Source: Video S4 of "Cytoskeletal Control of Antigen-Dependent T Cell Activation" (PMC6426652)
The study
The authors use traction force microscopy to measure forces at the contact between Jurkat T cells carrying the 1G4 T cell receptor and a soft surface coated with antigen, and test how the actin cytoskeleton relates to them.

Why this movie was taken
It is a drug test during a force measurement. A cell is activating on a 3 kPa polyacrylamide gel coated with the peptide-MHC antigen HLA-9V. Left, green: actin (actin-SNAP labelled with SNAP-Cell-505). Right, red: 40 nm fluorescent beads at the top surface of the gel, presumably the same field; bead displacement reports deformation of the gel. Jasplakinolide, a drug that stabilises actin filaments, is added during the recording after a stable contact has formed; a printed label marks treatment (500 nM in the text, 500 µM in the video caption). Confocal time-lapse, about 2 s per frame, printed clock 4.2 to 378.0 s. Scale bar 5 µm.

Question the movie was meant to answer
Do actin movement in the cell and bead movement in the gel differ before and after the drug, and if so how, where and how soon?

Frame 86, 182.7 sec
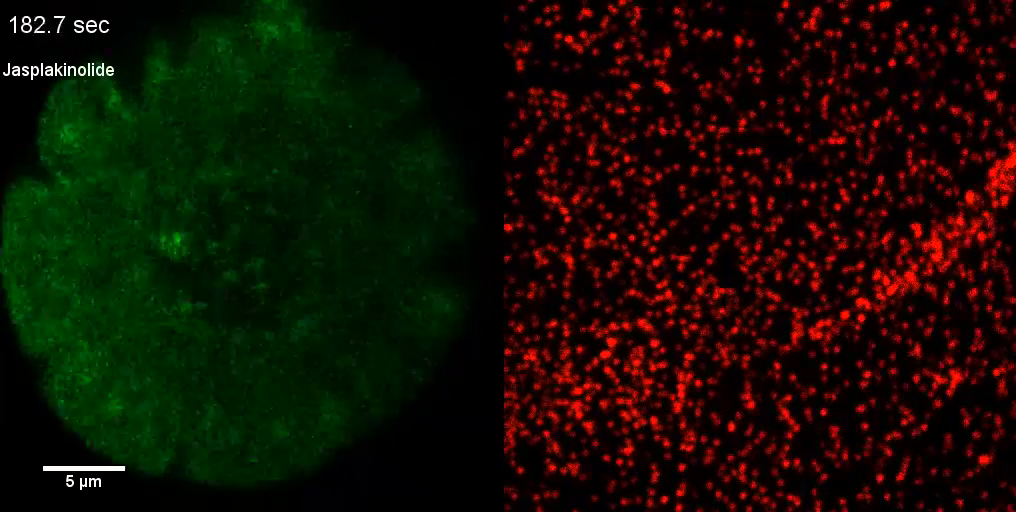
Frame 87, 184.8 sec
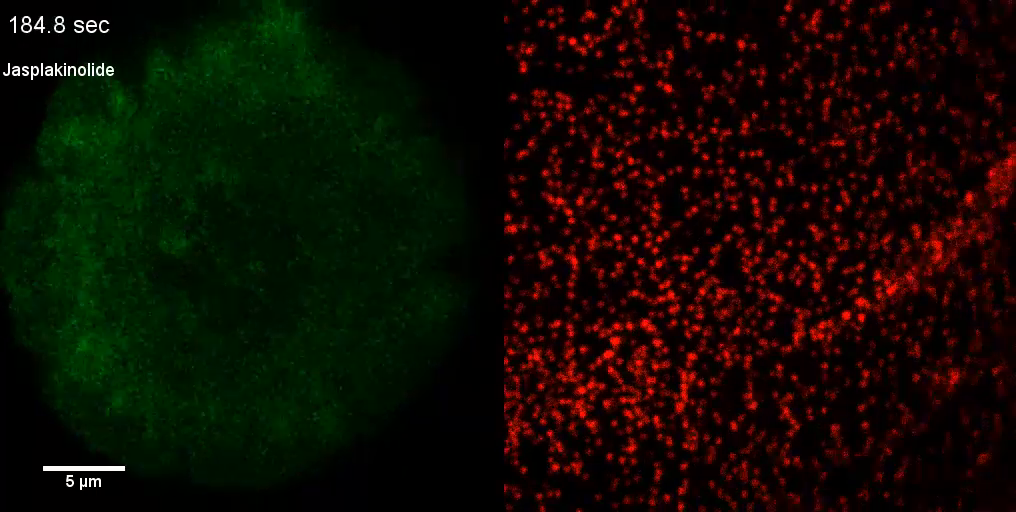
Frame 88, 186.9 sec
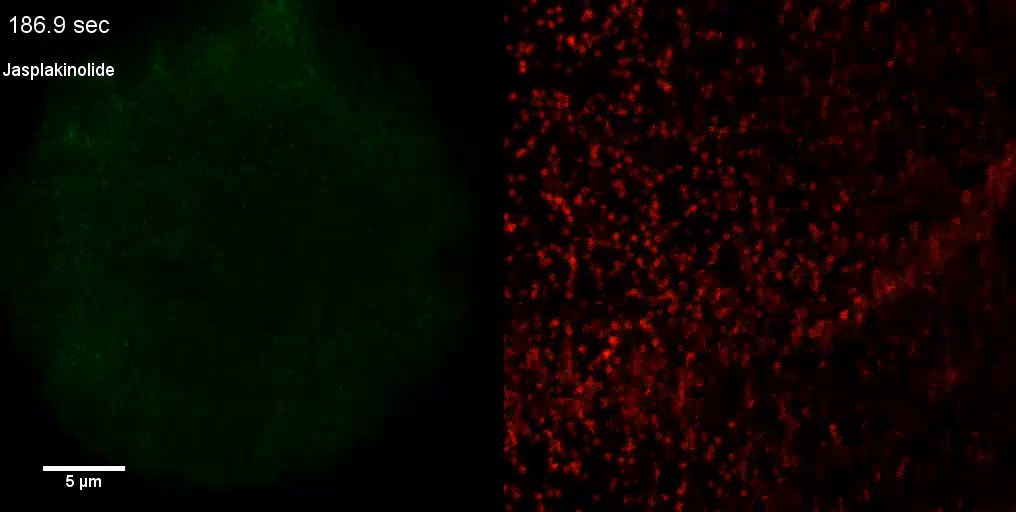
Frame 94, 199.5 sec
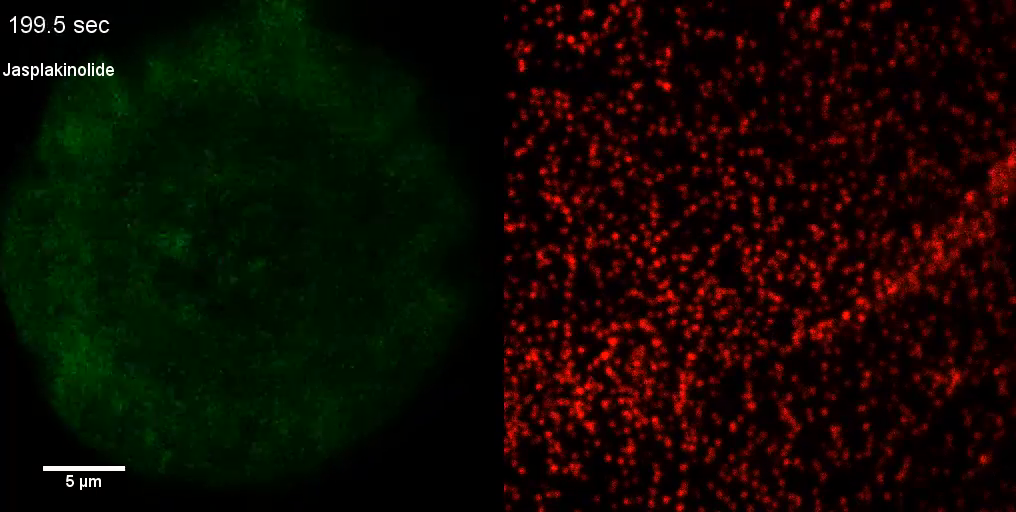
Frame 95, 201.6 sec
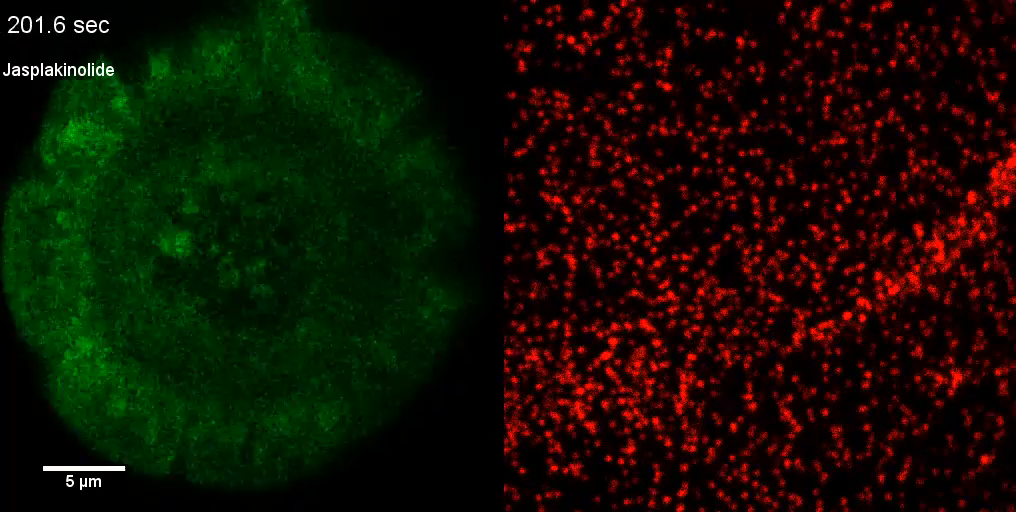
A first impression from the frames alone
The gel lets go over tens of seconds after flow has already stopped. From the note measurements: inward bead shift is held to about 183 s, rim flow has stopped by 202 s, and the shift decays with a time constant near 40 s. Established: polyacrylamide is largely elastic, so its own recoil at this scale should be much faster. The slow step is therefore probably in the cell: receptor-ligand bonds unbinding without reloading, creep of the stabilised network, or gradual loss of myosin tension. If unbinding dominates, the decay would report loaded bond lifetime in the cell. Shifts are only tens of nanometres in one cell.

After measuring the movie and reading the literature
Frozen T cell releases its grip slowly
In one activated T cell whose actin was frozen by a drug, the gel beneath stayed pulled inward by tens of nanometres in a ring under the inner part of the contact and eased back over about a minute, although small patches of the same gel snap back within seconds when a single grip fails.

One cell, one movie. The decisive tests (instant cell removal, myosin inhibition, a second jasplakinolide cell) cannot be run on the supplied files, so the cause is untested.

A T cell pulls its substrate inward because actin flowing towards the centre drags on antigen-bound receptors. This movie freezes the flow with jasplakinolide. The first reader claimed that the gel then let go slowly and that the slow step lay in the cell.

The slow release is there. After removing stage drift using beads outside the cell, a ring 4-10 µm from the contact centre was displaced inward 50 nm before the drug and 46 nm at 202 s, relaxing to 18 nm by 239 s and a flat zero after about 325 s. Of 243 ring beads, 210 moved outward, as did 16 of 16 sectors. Fitted times are 30-50 s. Actin flow had already fallen more than tenfold just inside the rim by 202 s. The location was misdescribed: this is a deep ring in all quadrants. The rim gained inward shift after the drug and released it only around 250 s, with brief residual actin creep.

Focus was lost at 185-199 s, giving large false shifts; those frames were excluded. Later sharpness does not track the decay, and the ring profile is not that of magnification or tilt. Beads just outside the cell decay similarly but less, consistent with elastic far field, though this does not exclude artefact.

The gel is probably not the brake: abrupt failures are 79% recovered in one 2.1 s frame, and in mmc2 78% in about 0.5 s. That tests micrometre scale only.

Unbinding beneath still actin predicts beads moving alone. In the ring, actin moved outward 27-28 nm (CI 1-41 and 14-39 for two filters; 13 of 16 sectors) against beads 28 nm; an earlier estimator gave 45 versus 30 nm. At rim and centre no actin recoil was resolved although beads recoiled, and the actin method gives spurious motion where signal is poor. Steps were no commoner than background. I favour tension fading in an attached inner network, at about even odds. The decay should not be read as a bond lifetime.

The paper reports load-fail events stopping immediately, not a residual ring or its decay. Nearest opened work is outward recoil with falling traction after RhoA activation ends in fibroblasts. New here is only the T cell, frozen-actin ring with its time course. Next: the other jasplakinolide cells with steady focus, prior myosin inhibition, and instant cell removal.

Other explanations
1. Bonds unbinding without reloading, so the decay reads bond lifetime: about 25% as dominant cause in the ring, more plausible at the rim and centre where actin is not shown to follow. For: some beads hold a plateau and then drop (a check traces). Against: 13 of 16 ring sectors show actin recoil of similar size; discrete steps are no more frequent than outside the cell, although many small unbinding events could look smooth. One cell and one ligand cannot give a bond lifetime.
2. Focus, optical or stage artefact after drug addition: about 12%. For: focus loss immediately before produced false 100-250 nm shifts; an earlier change near 50 s also altered left-side readings; the outside beads' decay matches in time. Against: from 204 s sharpness stays within about 5% of final with no matching trend; the field is low at centre and corners, unlike magnification or tilt; the pre-drug ring (50 nm) continues into the post-drug ring (46 nm).
3. Slow gel recoil at cell scale (poroelastic or viscoelastic): about 10%. For: snap-backs test about 1 µm only and drainage time grows with length squared; no cell-removal control. Against: with typical polyacrylamide diffusivity (established, not measured here) several µm drain in seconds. The gel is 20-30 µm thick.
4. Slow drug entry, residual flow or shape change: about 3% for the ring, where flow is near zero, but the best account of the late rise and delayed fall at the rim.
The outside beads meet the letter of the first reader's refutation test. Their smaller amplitude (about 9 versus 28 nm recoil), falling with distance, is what an elastic far field would give and argues against uniform drift, but does not prove it.

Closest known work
Nearest opened: PMC5477492, optogenetic RhoA in fibroblasts. When activation stops, traction energy returns to baseline and actomyosin flow reverses outward, read as elastic network recoil. Same: outward actin recoil with falling traction on an elastic gel. Different: stress fibres and focal adhesions, minutes, contractility switched off rather than filaments frozen. What is left as new: a ring-shaped residual in a T cell antigen contact that outlasts actin-flow arrest and fades with tau of about 30-50 s, in one cell.
PMC6426652 (source, opened): abrupt end of load-fail events after jasplakinolide; no slow component reported. It shows global contraction on PLL plus OKT3, a different coating.
PMC4779853 (review, passages opened): polymerisation pushes, myosin contraction pulls and stabilises the synapse network; no drug-relaxation time course in those passages.
Abstracts only: PMC5560663 (contractile actomyosin arcs in T cells), PMC5299216 (jasplakinolide slows beads on lamellipodia), PMC7334032 (ordinary polyacrylamide called purely elastic).
Hui et al. 2015 and Babich et al. 2012, cited by the source, were not read; a similar decay there cannot be ruled out.

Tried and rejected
- Uncorrected bead shifts: rejected, stage drift of 50-190 nm exceeds the signal.
- Data from 184.8-199.5 s: rejected, defocused.
- 4-50 s as pre-drug baseline: rejected, left-side beads blurred, outside strain 31 nm per 10 µm.
- Magnification or tilt: disfavoured by ring profile and steady sharpness.
- Bleed-through as the cause of co-motion: rejected.
- Release mainly by discrete bond failures: not supported; step rate equals outside background.
- Actin-bead co-motion over the whole contact: not supported at rim or centre; kept for the ring only.
- Single 40 s tau for all beads: rejected, rim delayed and sigmoid.
- 'Lower half first': not found.
- Y27632 movie as replicate: not comparable.
- First run of the sector test returned no output; rerun in a check.
- mmc3 viewed only (about 10 s per frame); mmc4 has no beads.

